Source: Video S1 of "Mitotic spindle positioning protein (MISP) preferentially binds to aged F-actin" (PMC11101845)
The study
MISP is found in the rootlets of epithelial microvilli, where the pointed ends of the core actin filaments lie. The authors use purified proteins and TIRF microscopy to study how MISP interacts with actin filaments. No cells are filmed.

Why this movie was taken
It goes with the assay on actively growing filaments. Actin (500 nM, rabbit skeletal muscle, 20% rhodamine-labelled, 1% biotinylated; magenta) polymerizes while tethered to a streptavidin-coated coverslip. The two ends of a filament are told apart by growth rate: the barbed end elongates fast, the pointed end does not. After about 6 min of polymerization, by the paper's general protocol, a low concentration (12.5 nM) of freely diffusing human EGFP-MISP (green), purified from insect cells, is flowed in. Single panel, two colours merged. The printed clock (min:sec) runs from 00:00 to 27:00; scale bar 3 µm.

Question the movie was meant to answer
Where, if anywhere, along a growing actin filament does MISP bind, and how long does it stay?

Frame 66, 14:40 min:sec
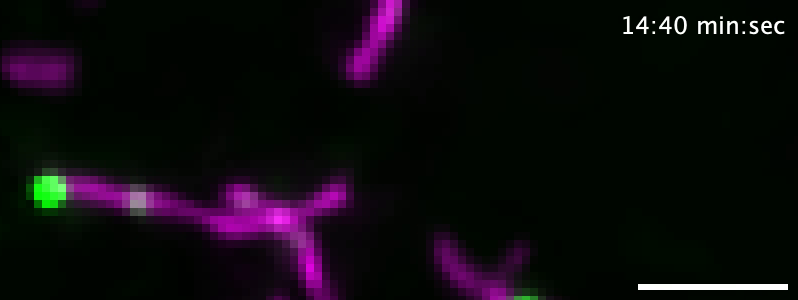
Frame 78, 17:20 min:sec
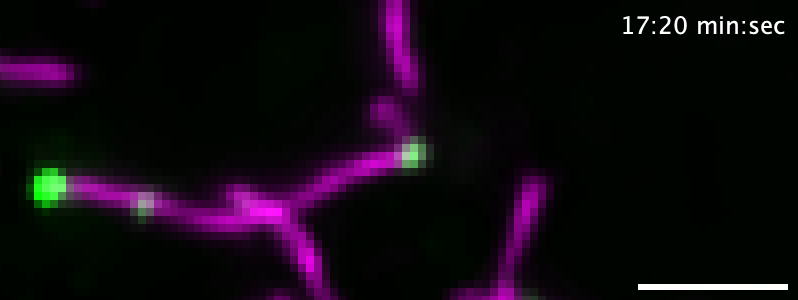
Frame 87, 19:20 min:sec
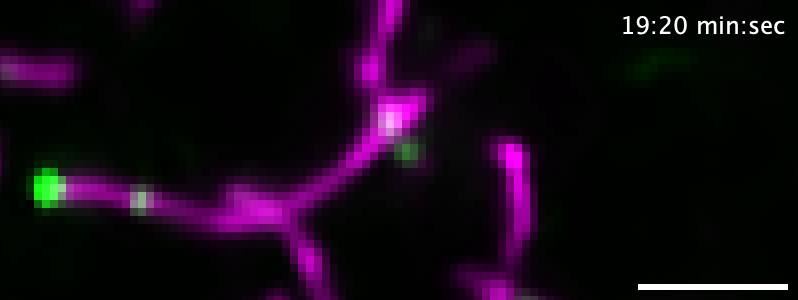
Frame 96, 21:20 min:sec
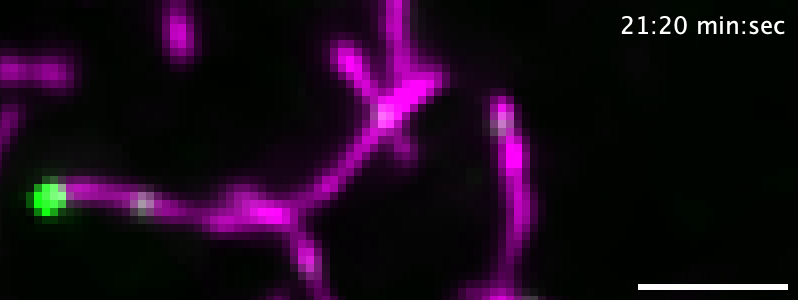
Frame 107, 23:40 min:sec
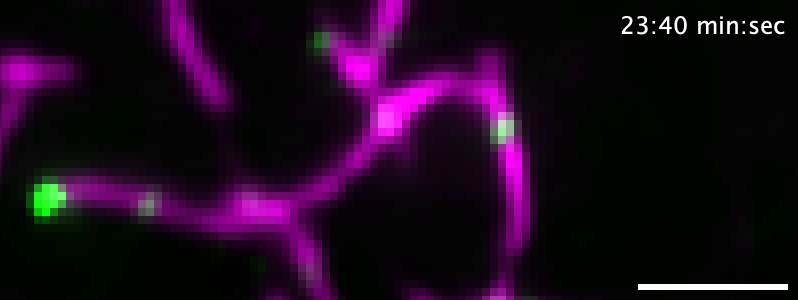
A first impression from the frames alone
A probable pointed end stays MISP-free for about 13 minutes. Frames: about 1 µm of actin lands at 14:00. Its outer end lengthens out of the field by about 14:40–15:20, while its inner end keeps nearly the same position to 27:00. By the polarity rule used here, the static end should be pointed. No clear EGFP-MISP spot is seen there in the views shown, although the bright end lies only 2–3 µm away in the same solution. The notes do not discuss this counterexample. Inference: pointed ends are not all equivalent. Binding may need a rare event such as oligomer arrival, a particular end structure or nucleotide state, or a minimum time after landing. Polarity rests on a short stretch of growth before the filament leaves the field.

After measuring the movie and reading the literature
One resting actin filament end stays MISP-free
One of four non-growing actin filament ends in this movie showed no MISP above background for 13 minutes, while brief MISP spots appeared further along the same filament; one end is too few to say whether this is chance at a low protein dose or a real difference.

MISP bundles actin in the rootlets of microvilli. This movie shows it binding near the pointed end of a growing filament. The first reader noticed another filament, landing at 14:00, whose static end seemed to stay MISP-free.

What could not be tested comes first. The filament leaves the field within 40 s, so its polarity is inferred, and the other three movies cannot show free MISP at pointed ends. A rate test that leaves this end out goes against chance (P 0.002-0.04).

What is seen: in 40 distinct time points over 13 min, the inner end does not grow while three barbed ends in the field advance 0.27-0.43 µm/min. EGFP at that end stays at background, apart from the skirt of a neighbouring spot at 16:40; the weak early MISP state on the original filament, about 60 grey levels up, would have been visible. The filament itself is not MISP-free: brief spots appear in 3 of 40 time points, 0.7-1.3 µm inside the end. The paper counts only events longer than 70 s, so these would not be scored.

The other static ends matter. The original end binds at 7:00 and jumps to saturation at 9:00. A hook-shaped end carries weak EGFP from its first view at 7:40 to the last frame. A stub end is bright from 17:00 to 19:40, then mostly bare. So 3 of 4 static ends bound MISP for at least 70 s and 1 of 4 did not. Pooling all four, a 13-min gap has a probability of 0.10-0.17. Both tests rest on 2-4 events counted after the fact, in a clip chosen to show binding.

I favour chance vacancy at low dose, at about 50%. A real difference between ends, a blocked barbed end, and hidden or brief binding remain possible. The cause is untested, and the statement covers one end.

An empty pointed end is not new. The paper's Fig. 2D plots one, chosen as a side-binding example; this filament sits unremarked in Fig. 2B; and Fig. S2B has filaments without EGFP. Fig. 3D shows a preference of 71 pointed, 34 barbed and 29 side captures, which does not require full occupancy. For another pointed-end binder, Srv2/CAP, 16% occupancy is reported at 8.3 nM, though its dwell is far shorter. The useful remaining question is the occupied fraction of pointed ends, which the paper does not give.

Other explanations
1. Pointed ends really differ (age, ADP state, end structure, MISP oligomers), about 20%. For: 3 of 4 static ends bound early, and the rate test without the target gives P at or below 0.04; the original end jumps from 58-86 to saturation in one 20-s step at 9:00. Against: the stub end later stays empty; the hook end stays occupied at weak, roughly single-spot levels (19-140), so bright oligomers are not needed for long occupancy; one filament only.

2. Stalled, capped or surface-blocked barbed end, about 18%. For: outward growth is three time points and could be settling into the TIRF field. Against: no net growth for 13 min where barbed ends move 0.27-0.43 µm/min, and no capper was added. Polarity of the hook and stub ends is also inferred; they lie in crowded crossings.

3. MISP present but hidden or too brief, about 12%. For: Figure 2 images were denoised, the display floor is clipped, and visits under 20 s can be missed. Against: spots peaking at 20-50 are visible 0.7-1.3 µm away on the same filament.

4. Bleaching or focus loss: not supported; a side spot still peaks at 110 late on.

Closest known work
PMC11101845 (source; opened, text read through): same experiment; Fig. 2D already plots a pointed end without lasting MISP and Fig. 2B includes this filament. It does not comment on empty ends.

PMC6876572 (Srv2/CAP with cofilin; opened in part): 16% of pointed ends occupied at 8.3 nM, 66% at 83 nM. Same: a pointed-end binder at nM dose leaves most ends empty. Different: protein, cofilin-decorated filaments, dwell about 2 s, so it does not predict MISP occupancy.

PMC9674292 and PMC7500696: seen only as search abstracts, not opened.

Left as new: only the explicit remark that this one filament end is bare; no new mechanism.

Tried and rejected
First count (3 static ends) missed the hook end, occupied from 7:40; it has been added and lowered the chance reading from 75% to 50%. My earlier remark that brief spots at 0.7-0.8 µm match the paper's near-end events is withdrawn: the paper requires more than 70 s. Rate test without the target (P 0.002-0.04) goes against chance and is kept in view. Bleaching, focus loss and failure to detect a lasting spot are not supported. Duplicate frames removed. S2-S4 cannot test the claim.

